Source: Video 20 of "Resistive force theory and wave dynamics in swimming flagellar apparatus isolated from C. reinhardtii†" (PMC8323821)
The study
The authors isolate flagellar apparatus (two flagella joined at their basal ends by the basal body) from a wall-less Chlamydomonas reinhardtii strain (SAG 83.81), reactivate them with ATP, and analyse flagellar beating and swimming in the absence of the cell body.

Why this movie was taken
It is an additional example of an isolated apparatus, shown to document the activity of its flagella and its movement. Imaging is label-free phase contrast in a 100 µm deep, casein-coated glass chamber; no fluorescent marker is used. Flagella appear as bright thin filaments; in the authors' intensity-inverted, processed images the basal body appears as a bright sphere. The preparation also contains detached single flagella, so not every filament need belong to an apparatus. Single panel. The printed clock runs from 0 to about 3913 ms; recordings in the study were made at up to 1000 frames per second, and many file frames are duplicates. Scale bar 5 µm.

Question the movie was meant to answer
What does each flagellum of the apparatus do, and does the apparatus move, and along what path?

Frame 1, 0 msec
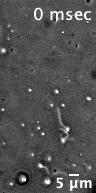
The system is the swimming engine of Chlamydomonas without its cell: two flagella, each a 9+2 axoneme, joined at their bases by the basal body complex. In each axoneme, dynein arms hydrolyse ATP and slide neighbouring doublets; because sliding is restrained, it becomes bending, and bends travel along the shaft. In the living cell the two flagella usually beat in a coordinated breaststroke. With the cell body and its cytoplasm gone, supplied ATP powers the motors, and any motion of the pair depends on how the two flagella's drag forces add up at the junction. The experiment asks whether each flagellum beats and what path their combined thrust produces.

At time zero, several filaments are crowded together in mid-chamber. One flagellum, about 12 µm long and so close to full length, runs gently curved to a bright body at one end, probably basal. Just beside it, a second bright body carries a strongly hooked, shorter flagellum. A faint strand emerges beyond this second body. It could be rooted there, or it could be the far end of another flagellum that starts at the first body and passes across the hook, which would make the first body the junction of the apparatus. The overlap leaves this open. Nearby, a shorter curved filament ends in its own bright body and may be a detached flagellum. The bends are compatible with active beating, but one frame cannot show whether they propagate.

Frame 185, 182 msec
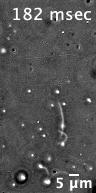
The first bright body reads as the basal body of the apparatus: it carries the long flagellum and a second, strongly beating one that crosses the hooked neighbour. This active flagellum beats at about 38 Hz, some seven beats here. At first its far end reappears beyond the neighbour's body every three or four moments, for example at 14 and 35 msec. Then its fold bulges past the hooked shaft and closes an apparent ring with it at 49, 77, 105, 126 and 154 msec. Such a ring is therefore one phase of a beat, repeated about every 27 msec, as dynein-driven sliding bends and straightens the axoneme. At 175 msec the shaft shrinks to a short piece and a bright spot, as if seen end-on, so the beat plane is probably turning out of the image.

The basal body moves about 2 µm sideways but advances only 0.5 µm, perhaps because the active flagellum works against its neighbour. The long partner shows no travelling wave; its bend near the basal body straightens and slightly reverses. The hooked flagellum keeps its shape while its body is displaced about 1.4 µm, by contact or flow. It is probably a detached single flagellum. The short curved filament nearby barely changes.

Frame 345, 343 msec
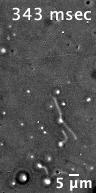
The active flagellum now beats clear of most of the overlap, and the apparatus starts to swim, partner tip leading. Its bend lies near the basal body at 245 msec, about 5 µm out at 252, near 7 µm at 259, and the shaft is almost straight at 266; a fresh bend sits near the base at 273. Each bend thus runs from base to tip within about 28 msec, and some six beats follow at roughly 38 Hz. All these bends fold toward the same side, opposite to the ring-forming fold before 182 msec. At 343 msec the shaft is caught straight and about 12 µm long, matching its partner.

The basal body advances about 2.2 µm toward the partner's side, near 14 µm/s when averaged over beats. Within each beat it slips back as the shaft folds and moves forward as the bend runs out, the recoil expected of a force-free swimmer at low Reynolds number.

The partner holds a gentle curve near its base and lies straighter by 343 msec, without a propagating bend. The hooked flagellum's body is pushed about 1.5 µm rearward by 266 msec and partly returns, probably by contact or flow, while its hook persists. It looks inactive.

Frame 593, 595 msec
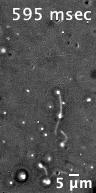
The active flagellum goes on beating at about 42 Hz, some ten beats here, while the whole apparatus rolls about its long axis. Soon after 343 msec the shaft becomes short, with a bright end at 357, because the beat plane now points along the line of sight. From 378 the bends fold to the side opposite to those before 343. One beat runs from a sharp bend near the basal body at 462 msec to a distal one at 469 and a nearly straight proximal shaft by 476; the next bend is there at 483. By 574 to 595 the shaft is short and straight again, seen edge-on. The change of side therefore reports rolling, not dyneins switching to a new bending direction.

The basal body advances about 3.2 µm, nearly all before 504 msec, and swings about 1 µm one way and then 1.6 µm back, as expected if it follows a helix seen from the side.

The partner's proximal curve follows the roll, flattening when the beat is edge-on. Its tip overlaps a particle from about 400 msec; a brief snag is possible. The active flagellum again overlaps the hooked one, which keeps its shape and drifts under 1 µm, so it is separate and largely inactive.

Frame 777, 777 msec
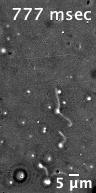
The active flagellum makes about seven beats, near 39 Hz, all folding to one side once the roll has brought its beat plane back into view. It is short and edge-on until about 609 msec. Then a bend sits beside the basal body at 623, and the shaft is nearly straight at 637; a fresh bend stands about 3 µm out at 644, forms a hook by 651, lies farther out at 658, and leaves the shaft straight at 665. The same sequence repeats to 777. Dynein-driven sliding thus sends each bend from base to tip in less than 30 msec, about 500 µm/s.

The basal body jerks back by roughly 1 µm as each fold forms and forward again as it runs out. Averaged over beats, it barely advances until about 650 msec and then gains speed, for about 2 µm in all, while swinging 1.2 µm to the side opposite the folds and starting back.

The partner's proximal curve has reversed together with the side of the folds, as a fixed bend would when the apparatus turns over. By 742 msec its tip projects beyond the particle, so any snag was temporary, or only overlap. The hooked flagellum drifts under 1 µm, still bent.

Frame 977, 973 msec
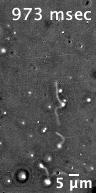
The apparatus rolls through another half turn while its active flagellum beats at about 38 Hz, some seven or eight beats. Bends still fold to the earlier side at 777 msec. From 791 to 819 the shaft is foreshortened and ends in a bright spot, because the beat plane lies edge-on. From 840 the bends fold to the opposite side: one is sharp near the basal body at 840, farther out at 847 and nearly run out at 854, and others follow at 861 to 882, 889 to 903 and onward to 973. The reversal of side comes with an edge-on phase, so it fits rotation of the whole apparatus better than dynein activity changing its preferred side.

The basal body advances about 3.3 µm, fastest, near 20 µm/s, around the edge-on phase, and swings about 1.7 µm sideways. Each beat adds only about 0.4 µm net, less than the roughly 1 µm the basal body moves back and forth within it.

The partner leads tip-first and carries a steady curve near its base from 840, of the sense opposite to that before the roll. It shows no travelling bend. The hooked flagellum barely changes.

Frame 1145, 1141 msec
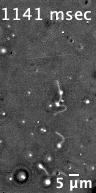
The active flagellum beats six or seven times at about 39 Hz while the apparatus rolls over and hardly advances. Bends fold to the earlier side until about 1029 msec. Between 1043 and 1085 the shaft looks straight and often short, with a bright end at 1078, because the beat plane is edge-on. From 1092 the folds appear on the other side: a bend close to the basal body at 1092 becomes a hook at 1099, lies distally at 1106, and is replaced by new ones at 1120 and 1141. The straight phase is therefore a view along the beat plane, not a pause in dynein activity.

The basal body swings about 2.2 µm sideways but gains only 0.6 µm, under 4 µm/s averaged over beats. Forward progress had been several times faster just before, although the beat rate is unchanged, so the rate of beating alone does not set it. A helical path seen obliquely could do this, but that is a guess.

The partner's proximal curve flattens during the edge-on phase and reverses with the folds, without a wave running along it. A bend fixed in the shaft and carried round by the roll would look like this. The hooked flagellum is unchanged.

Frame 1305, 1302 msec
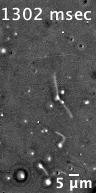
The active flagellum sends out about seven successive bends at roughly 43 Hz, all to one side, and the apparatus advances about 2.4 µm, partner tip leading. In one beat the bend is about 3 µm from the basal body at 1162 msec, folds the shaft into a hook near 5 µm at 1169, lies near 7 µm at 1176, and leaves only a curved tip at 1183; fresh proximal bends follow at about 1190, 1211, 1239 and 1260. Dynein-driven sliding carries each from base to tip, one starting as the last one leaves. From 1281 the shaft shortens and straightens, with a bright end at 1288, because the beat plane is turning edge-on, so its straightness at 1302 does not mean that beating has slowed.

The basal body moves furthest back when the shaft is folded and furthest forward when it is straight, swinging about 1 µm per beat; the net gain per beat is near 0.3 µm. Averaged over beats its path moves sideways by less than half a micrometre.

The partner's proximal curve keeps its sense and flattens toward 1302, as the roll turns it, without a travelling wave. The hooked flagellum keeps its shape.

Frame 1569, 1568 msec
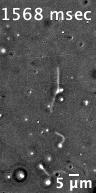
The active flagellum beats about ten times at roughly 39 Hz while the apparatus rolls through another half turn. From 1302 to 1372 msec the beat is nearly edge-on, so the shaft looks almost straight, with a shortened shape at 1316 and 1337. From 1386 the folds appear on the side opposite to that before 1302: a proximal bend at 1407 becomes a fold at 1414 and lies near the tip at 1421, and fresh bends follow about every 25 msec. Each runs from base to tip; a bend seen nearer the base than an earlier one belongs to a later beat. After about 1526 the folds flatten again as the plane turns away.

The basal body advances about 3.6 µm, fastest, near 19 µm/s, around 1350 msec and slowest by 1568. It swings about 1 µm sideways until 1449 and then returns. This slow zigzag has the period of the change of bend side, so both probably come from rolling along a helical path. Particles beside the basal body may add some drag.

The partner curves near its base most strongly at the turning point of the swing, when its sideways velocity is near zero. Drag from the swing would be weakest then, so a bend set in the shaft fits better. The hooked flagellum is unchanged.

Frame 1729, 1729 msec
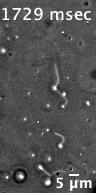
The active flagellum makes about six beats at 40 Hz, and the roll carries its folds from edge-on to the other side. Until about 1610 msec the shaft looks straight or short, the beat plane lying along the line of sight. At 1624 a sharp bend stands near the basal body on the new side, at 1631 it is farther out, and the shaft is straight at 1638; further folds peak near 1652, 1673, 1701 and 1722. The bends near 4 µm at 1624 and near 9 µm at 1729 therefore belong to different beats. Each bend crosses the axoneme in about one period, near 25 msec, so dynein-driven bending propagates at several hundred micrometres per second.

The basal body swings about 1.5 µm to the side opposite the new folds by 1680, returns slightly, and advances about 1.5 µm, mostly after 1650. The slow gain during the edge-on phase and faster gain later resemble the previous turn of the roll.

The folds overlap two particles beside the shaft, which may be touched or dragged. The partner kinks near its base from about 1617 in the sense opposite to that before the roll and holds that shape without a wave. The hooked flagellum is unchanged.

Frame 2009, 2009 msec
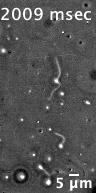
The active flagellum beats about eleven times at close to 40 Hz, while the apparatus turns over and begins to turn back. Folds keep the earlier side until 1771 msec. The shaft is then short and bright-ended, edge-on, until about 1806. From 1820 to 1981 each bend folds to the opposite side, with hooks at 1841, 1869, 1897, 1918 and 1939, so the apparently standing hook near 5 µm is the same phase of successive beats. The plane is edge-on again at 1988 to 2002, with a strongly shortened shaft at 1995, and at 2009 a proximal bend of the original side has returned. Dyneins drive a beat about every 25 msec; the slower alternation of side is the roll.

The basal body advances about 3.4 µm and swings about 1.7 µm sideways by 1890, then back by a similar amount. It moves fastest, near 18 µm/s, around the first edge-on phase and slows to about 7 µm/s near the second.

The partner's proximal curve reverses with each half turn at the same strength and without travelling waves. The most economical reading is a shaft with a fixed bend, carried round by the roll. The hooked flagellum is unchanged.

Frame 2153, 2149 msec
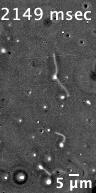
The active flagellum sends out five or six bends at about 40 Hz, all folding to the same side, and the apparatus advances almost steadily, partner tip leading. Bends stand near the basal body at 2009, 2037, 2058, 2086 and 2114 msec; each becomes a rounded hook within about 7 msec and has run out, leaving an almost straight shaft, about 14 msec after that. The phase of bending lags steadily along the shaft, by roughly 200° or more from base to tip, which shows a base-to-tip wave about as long as the flagellum, travelling near 500 µm/s. Tens of hertz is usual for reactivated axonemes; isolated wild-type Chlamydomonas axonemes beat near 68 Hz in other work (PMC4924999).

The fold is always to one side because the waveform is asymmetric: its average curvature is about 0.16 rad/µm, somewhat below the 0.23 found for such axonemes elsewhere (PMC4924999).

The basal body gains about 1.8 µm, near 13 µm/s, with back-and-forth motion close to 1 µm in every beat and little net sideways shift. The partner rocks by only a few degrees in step with the basal body, with no lag along its length, so it behaves as a nearly stiff passenger. Its proximal curve relaxes slightly. The hooked flagellum is unchanged.

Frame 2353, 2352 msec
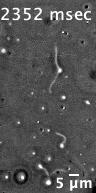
The active flagellum beats about eight times at 40 Hz as the apparatus rolls through a half turn and swims forward. Between 2156 and 2205 msec the beat plane is nearly edge-on, so the shaft looks straight and periodically short, with a bright end at 2163 and 2191. From 2212 the folds appear on the opposite side: a proximal bend at 2212 lies farther out at 2219 and near the tip at 2226, and the next forms at 2240, with hooks again at 2268, 2289, 2317 and 2345. Each bend crosses the flagellum in about one 25 msec beat, so bends seen 65 msec apart are two or three beats apart.

The basal body advances about 3.1 µm, fastest, near 22 µm/s, just after the edge-on phase, and slows to about 5 µm/s by 2352. It swings nearly 2 µm sideways by 2282 and then starts back, while moving roughly 1 µm back and forth within every beat.

The partner's proximal curve reverses with the side of the folds and is strongest at the turning point of the swing. It carries no wave, as a bend fixed in the shaft and turned by the roll would not. The hooked flagellum is unchanged.

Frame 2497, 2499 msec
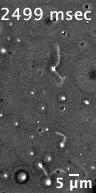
The apparatus rolls over once more, so the folds of its active flagellum change side, and it answers mainly with a sideways swing and little forward gain. The flagellum makes five or six beats at about 38 Hz. A fold to the earlier side is still clear at 2366 msec. From 2380 to 2422 the shaft is straight and strongly shortened at 2394 and 2415, the beat plane being edge-on; at 2436 a bend stands beside the basal body on the new side, and full hooks follow at 2443, 2471 and 2492. Foreshortening between the two sides argues for rotation of the whole beat plane rather than for dynein activity choosing the other side.

The basal body swings nearly 2 µm to the side opposite the new folds and advances about 1.1 µm when averaged over beats, near 8 µm/s. Within each beat it is pushed back about 1 µm as the shaft folds and recovers as the bend runs out.

The partner's proximal curve straightens while the beat is edge-on and then reverses, without a wave. Out-of-focus speckle overlaps the hooks and makes their outer shape uncertain. The hooked neighbour is unchanged.

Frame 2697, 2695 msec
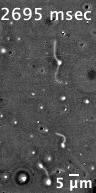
The active flagellum makes seven or eight beats at about 38 Hz, and a half roll takes its folds from one side to the other. Successive moments 7 msec apart show single beats clearly: a proximal bend at 2534 msec is a hook near 5 µm at 2541, lies distally at 2548, and leaves a nearly straight shaft at 2555, when the next bend is about to form; the same sequence runs from 2562 to 2576 and from 2583 to 2597. At 2611 the shaft almost vanishes into a bright spot, because it points along the line of sight. From 2639 the folds lie on the opposite side.

The basal body advances about 2.8 µm, fastest, near 17 µm/s, around the edge-on phase, and swings 2 µm sideways. Its position within each beat follows the extension of the active flagellum almost exactly: furthest back when the shaft is folded, furthest forward when it is straight. This is the push and recoil of a swimmer without inertia, and the small imbalance between them is the net gain.

The partner's proximal curve reverses with the roll, while its distal half stays nearly straight along the swimming axis. It shows no travelling bend. The hooked flagellum is unchanged.

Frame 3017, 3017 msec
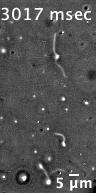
The active flagellum beats about twelve times at close to 38 Hz while the apparatus turns over twice. Folds lie on one side until about 2800 msec. The shaft is short and bright-ended at 2814 to 2821, edge-on; then from 2835 to 2989 every bend folds to the opposite side, with hooks at 2842, 2870, 2898, 2919 and 2947. It is edge-on again at 2996 to 3010, and by 3017 a gentle proximal bend of the first side is beginning. The two changes of side, each with foreshortening between, report half turns of the roll.

While the folds are in view the bending phase lags by about 28° per micrometre toward the tip, so each bend travels outward near 500 µm/s and the shaft holds roughly one wavelength.

The basal body swings 2 µm sideways by 2898 and returns about two-thirds of that. It advances 3.6 µm, partner tip leading, slowest at the first edge-on phase, near 3 µm/s, and fastest, near 20 µm/s, at the second.

The partner's proximal curve reverses and reverses back with the roll. It rocks by less than 10° at the beat frequency with no lag along its length, unlike its companion, so it is not sending out a beat. The hooked flagellum is unchanged.

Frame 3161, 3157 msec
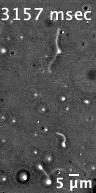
The active flagellum sends out five or six bends at about 40 Hz, all to one side, with its beat plane well in view. Bends stand close to the basal body at 3024, 3045, 3073, 3101, 3122 and 3143 msec. One of them is proximal at 3073, a rounded hook at 3080, distal at 3087, and gone from an almost straight shaft at 3094. The nearly straight shaft at 3136 is the same phase two beats later, so bends seen 70 msec apart are about three beats apart. The lag of bending along the shaft again shows base-to-tip travel near 500 µm/s, carried by dynein-driven sliding.

The basal body gains about 2.1 µm, over half of it by 3094, and then slows; within each beat it moves forward and back by about 1.2 µm. Its sideways swing reaches a turning point near 3101, under 1 µm from its start, and reverses.

The partner's proximal curve is strongest around that turning point, when the sideways velocity is near zero, which speaks against drag from the swing as its cause. A bend set in the shaft, or held there by a steady pull from the beating flagellum, fits better. Its distal half stays straight. The hooked flagellum is little changed.

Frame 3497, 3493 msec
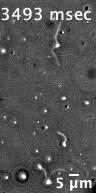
The apparatus completes most of a full turn about its long axis while the active flagellum beats about thirteen times at 39 Hz. Folds lie on one side until 3178 msec. The beat is edge-on from about 3185 to 3248, with a very short, bright-ended shaft at 3199; folds lie on the opposite side from 3262 to 3374, the beat is edge-on again from 3388 to 3430, and the first side returns from 3444. The near 400 msec repeat is therefore the roll, about 2.5 turns per second, and each turn contains about sixteen beats. In living Chlamydomonas a roll of 1 to 2 Hz comes from a nonplanar beat (PMC7617974); a slightly nonplanar beat probably turns this apparatus too.

The basal body swings 2 µm sideways by 3297 and back by 3493, once per turn, tracing the zigzag expected of a helical path seen from the side. It advances about 3.3 µm, slowest, near 4 µm/s, at the first edge-on phase and faster, near 15 µm/s, at the second.

The partner's proximal curve reverses and returns with the roll, without a wave. The hooked flagellum now slowly opens, from a bend of roughly 80° toward 65°, perhaps by tilting.

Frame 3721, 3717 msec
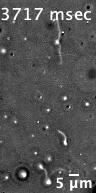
The active flagellum beats eight or nine times at about 39 Hz, and another half roll moves its folds to the opposite side. Folds keep the earlier side until about 3577 msec; at 3584 to 3612 the shaft is straight, shortest at 3598, as the beat plane passes edge-on; from 3619 the bends fold the other way. One beat has a proximal bend at 3640, a hook at 3647, a distal bend at 3654 and a nearly straight shaft at 3661, and others follow with hooks near 3675 and 3703. Dynein-driven bends keep running from base to tip at the same rate throughout, whichever way the apparatus faces.

The basal body swings about 1.7 µm to the side opposite the new folds by 3675 and gains only about 1.4 µm, with almost no advance until near 3600 and a faster gain later. The beat rate does not drop, so the slow phase goes with the roll and not with failing motors.

The partner's proximal curve straightens and reverses with the roll, but its tip is hidden by the printed clock. The hooked flagellum keeps opening, to a bend near 50°, while its bright body looks elongated, so tilt or roll of this detached flagellum is as likely as real straightening.

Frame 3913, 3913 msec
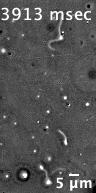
The active flagellum makes about seven beats near 37 Hz, and a last half roll returns its folds to the other side. Folds on the earlier side peak at 3731 and 3759 msec. At 3780 the shaft is short and bright-ended, edge-on, and straight at 3794; from 3801 each bend folds the opposite way, sharp near the base at 3801, 3829, 3857 and 3885, rounded about 7 msec later, and nearly run out 14 msec later. At 3913 it is caught in a hook. Bends still travel from base to tip, and the flagellum shows no sign of stopping.

The basal body advances about 2.8 µm and swings about 2 µm sideways, fastest around 3800, with a recoil near 1 µm each time the shaft folds. The partner's proximal curve straightens and reverses with the roll, without a wave.

Over the whole recording, the apparatus advances about 45 µm at 11.8 µm/s on a zigzag that fits a helical path, driven by one flagellum beating at close to 40 Hz, while the other travels ahead as a nearly stiff, bent passenger. The hooked flagellum has opened into a gentle arc without visible beating.

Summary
The isolated apparatus swims because one of its two axonemes beats. Dynein-driven sliding sends bends from its base to its tip at 37 to 43 Hz, near 500 µm/s, and their drag pushes the basal body and the other flagellum ahead, partner tip first. The pair starts overlapping a hooked neighbour and both shafts are clearly seen, each about 12 µm long, by 343 msec. Within each beat the basal body moves about 1 µm back as the shaft folds and forward as it extends, leaving about 0.3 µm net. The folds are one-sided, so the waveform is asymmetric. Every 200 msec or so the shaft foreshortens (357, 1995, 2611, 3199 msec) and the folds then appear on the other side: the whole apparatus rolls about its long axis, once in 380 to 520 msec, about 17 beats. The basal body zigzags about 2.6 µm with the same period, as a helix would look from the side. Net advance is about 45 µm in 3.9 s, 11.8 µm/s. The detached hooked flagellum never beats; it bends by about 100° mid-movie and opens to about 50° late, while its body drifts about 3 µm out and mostly back.

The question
The movie answers this well. The trailing flagellum beats throughout: its local angle oscillates by roughly 25 to 40° at the beat frequency, with a phase lag growing toward the tip. The leading flagellum does not beat visibly: over the same periods it rocks by less than 10°, without lag along its length. Its proximal bend, about 30°, reverses with each half roll at the same strength and is greatest at the turning points of the swing, which fits a bend fixed in the shaft, or held by a steady load, better than drag or weak beating. The apparatus moves along a nearly straight line overall, with about 3 µm net sideways displacement, by a rolling, probably helical path. Neither the handedness of the roll nor motion in depth can be read from this single focal plane.

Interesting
First, inactivity of one flagellum may be what permits this swimming. The flagella lie almost opposite each other (973, 2695 msec), so equal base-to-tip waves along both would largely oppose one another. I am confident of the asymmetry, moderately of its consequence. Why the partner is silent is unknown: damage, or selective inhibition of one flagellum. Calcium titration and cis/trans labelling could test the second; resistive-force calculations could test the cancellation.

Second, rolling probably keeps the path straight. The beat carries a mean curvature near 0.15 to 0.2 rad/µm, and isolated wild-type axonemes with a curvature of 0.23 rad/µm turn steadily as they swim (PMC4924999). Rolling at about 2.3 Hz would average that turning into a helix. Living cells roll at 1 to 2 Hz because their beat is nonplanar (PMC7617974); a nonplanar beat here, or the bent partner acting as a chiral rudder, could supply the torque. This is a guess. Three-dimensional imaging, and laser removal of the partner, would separate these.

Third, beat-averaged forward speed varies several-fold once per roll, from a few to about 20 µm/s, at a nearly constant beat rate, always slow at one edge-on phase and fast at the other. An axis tilted from the image plane or a nearby wall could cause it; confidence is low. Focus-resolved tracking would help.

